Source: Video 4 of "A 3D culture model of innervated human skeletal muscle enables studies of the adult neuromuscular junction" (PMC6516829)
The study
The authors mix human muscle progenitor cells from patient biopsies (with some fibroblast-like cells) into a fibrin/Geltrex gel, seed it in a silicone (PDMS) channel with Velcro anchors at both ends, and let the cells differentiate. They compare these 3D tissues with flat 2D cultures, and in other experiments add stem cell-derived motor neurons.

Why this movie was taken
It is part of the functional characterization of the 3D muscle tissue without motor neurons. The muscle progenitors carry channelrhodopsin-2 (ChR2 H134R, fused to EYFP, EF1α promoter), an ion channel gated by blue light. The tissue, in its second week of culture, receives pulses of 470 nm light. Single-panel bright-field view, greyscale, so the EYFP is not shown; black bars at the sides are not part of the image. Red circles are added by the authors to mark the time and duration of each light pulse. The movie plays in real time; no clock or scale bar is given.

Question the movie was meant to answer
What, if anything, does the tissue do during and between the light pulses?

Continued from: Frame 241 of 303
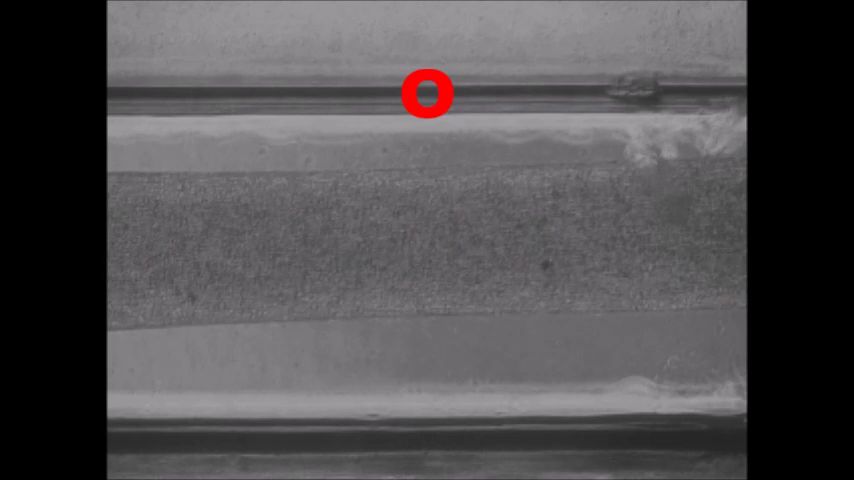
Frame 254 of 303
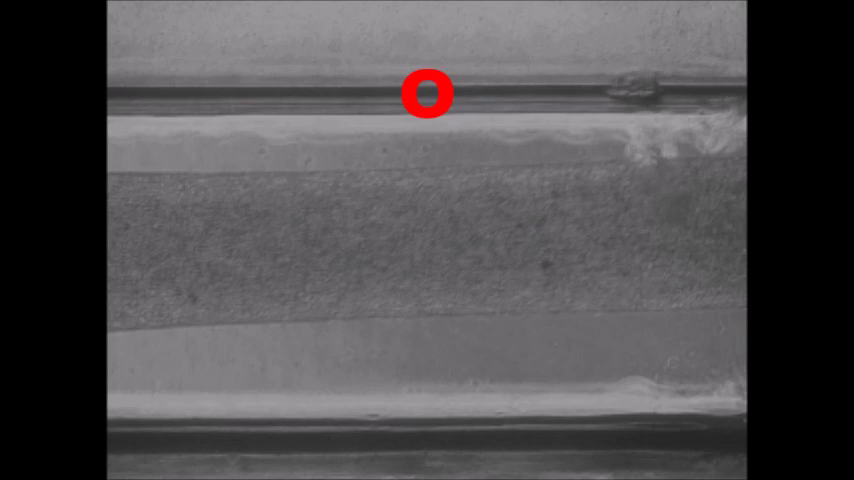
The third pulse drives the largest excursion so far at this stage, and the strip is still contracted late in the light. The narrower end is pulled toward the wider part by nearly 2% of the strip's width within about six frames. The wider part then turns back toward the narrower end, so the ends close on each other and the visible segment shortens by nearly 0.6%. The strip near its wider end also thickens by about 1%, as tissue of constant volume should when it shortens. By now the narrower end has begun to swing back, but about 0.4% of shortening remains.

The order is that of the first pulse: a pull toward the wider part, then convergence. A repeatable order suggests a built-in pattern, such as stronger or better-lit myotubes on one side, rather than random firing. The response has not weakened with repetition. Any incomplete recovery of ChR2's peak current is therefore not limiting; the remaining current probably still brings the myotubes to threshold.

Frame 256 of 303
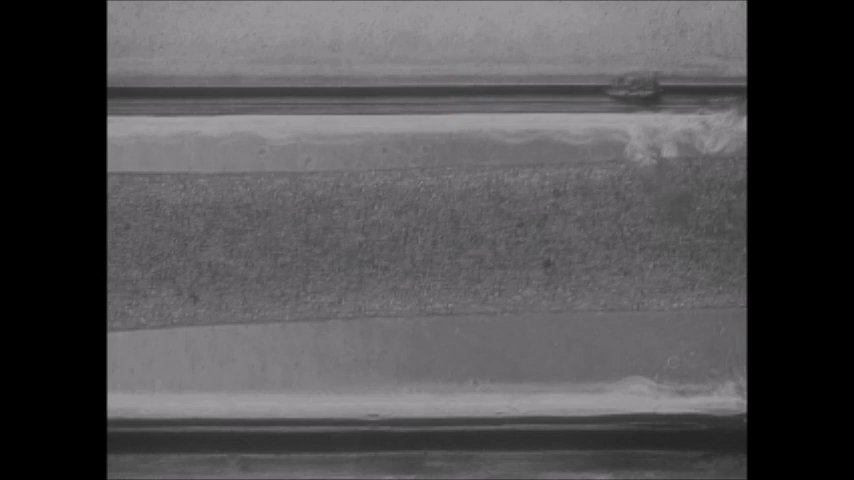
The third light pulse has ended, and the strip swings rapidly rather than simply relaxing. Within these two frames the visible segment moves toward the narrower end by about 0.7% of the strip's width. It crosses its resting position along most of its length, and its sideways tilt increases. About 0.35% of shortening remains, and the channel walls hold still, so the tissue itself has moved.

The end of the light need not be the cause. During the first pulse a similar reversal came while the light was still on. About 70 ms at ordinary video rate (my assumption) also leaves little time for repolarization, calcium reuptake and cross-bridge detachment. A shift in the balance of pull is likelier, with myotubes on the wider side easing while those toward the narrower end still hold. If so, the strip should now stay displaced toward the narrower end in the dark, as after the other pulses; a return to rest would point to true relaxation.

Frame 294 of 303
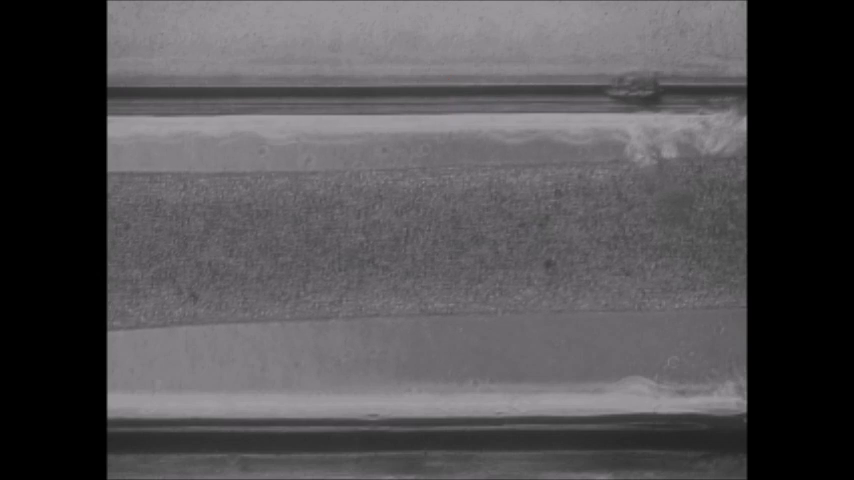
The contraction outlasts the third pulse and includes a second pull in the dark. The local shortening fades within about 20 frames, while the strip lies displaced toward the narrower end and tilted, as after the earlier pulses. Then, about 24-30 frames after light-off (roughly 1 s at ordinary video rate, my assumption), the whole visible segment moves farther toward the narrower end, to over 1% of the strip's width from rest. It is not shorter then, and if anything slightly stretched. It has since begun to return, but is still clearly displaced.

A segment that is carried along without shortening is being pulled by others. Myotubes toward the narrower end, probably beyond the field, may have fired again in the dark, or those on the opposite side may have relaxed and let a standing pull win. Afterdischarge in depolarized myotubes would explain the first, unequal relaxation the second. Calcium imaging along the whole strip would separate them. ChR2 itself should have closed long before.

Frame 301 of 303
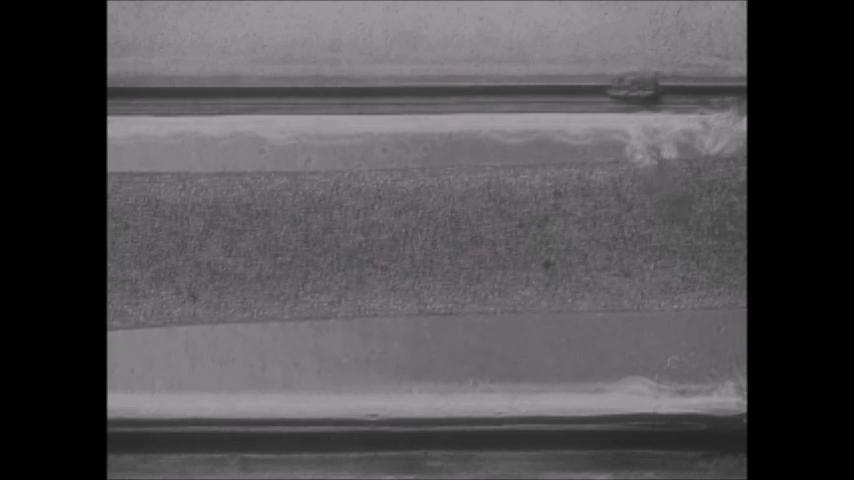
The muscle strip releases its third contraction. Early in this interval, about 40 frames after light-off (1.3-1.6 s at 25-30 frames per second, my assumption), most of the remaining displacement and nearly all of the tilt disappear in one quick step. The strip then lies still, a small fraction of a dark spot's diameter short of its starting place, much like the slow remainder after the second pulse.

All three pulses have thus been followed by the same course: movement at or soon after light-on, shortening of the visible segment, a displaced posture held for more than a second in the dark, and abrupt release. The chain from membrane to myosin therefore works in this nerve-free tissue, and so does relaxation, though it is slow. The release took longest here, after the extra pull in the dark. Whether this signals fatigue, slower calcium reuptake or just variation cannot be told from three pulses.

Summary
The tissue is a strip of human myotubes and matrix held between two anchors. Blue light replaces the missing motor nerve: ChR2 should admit cations and depolarize the myotubes, leading to calcium release and sarcomere shortening. Times below assume 25-30 frames per second.

The strip was still before stimulation (frames 1-30, about 1 s). It then contracted with each of three pulses (marker on at frames 31-45, 135-149 and 241-255, about 0.5 s each). Movement began in the first marked frame for pulses 1 and 3 and four frames later for pulse 2. The visible segment shortened by 0.5-0.6% and shifted along its axis by about 1-2% of its width, while the channel stayed still. Local shortening largely faded during or soon after the light. The strip nevertheless stayed displaced and slightly tilted, then released abruptly about 29-40 frames after light-off (1.0-1.6 s). It returned close to its starting position each time.

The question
Answered for this tissue: it contracts once for each light pulse. Each contraction starts in the light and outlasts it, so that it lasts about 1.4-2.2 s in all. Between contractions the strip is mechanically quiet (about frames 80-138 and 181-240, roughly 2 s each), with no separate spontaneous twitch. Three matches between light and movement, with none starting from rest in the dark, make light the likely trigger. The movie still lacks a ChR2-negative control. In mouse muscle with the same channel, tissue lacking ChR2 did not respond to light (PMC4475236). The movements are small and the video refreshes its picture only every two or three frames, so latencies are rough, and contractions too weak to move the strip would be missed.

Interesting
First, contraction outlasts the light by more than a second, although ChR2 H134R closes in tens of milliseconds (PMC4475236). Slow calcium reuptake in immature myotubes, firing after the light, or unequal relaxation along the strip could explain this. The delay is well supported; its cause is a guess. Calcium and membrane-potential recording across light-off would separate these.

Second, the visible segment is first pulled toward the wider part in pulses 1 and 3, then its ends converge, then it is carried toward the narrower end. After pulse 3 it was pulled further in the dark without shortening. Different regions are therefore probably pulling at different times. Patchy ChR2 expression, uneven light or differing myotube maturity could set the order. Imaging EYFP and strain along the whole strip would test this.

Third, the response does not fade over three pulses: shortening is similar each time and the third displacement is the largest. This channel's peak current recovers incompletely in 3 s in voltage-clamped cells (PMC3772068), so the current that remains is probably still enough. Confidence is moderate, because displacement is not force. Varying the dark interval while recording force would show how much reserve there is.

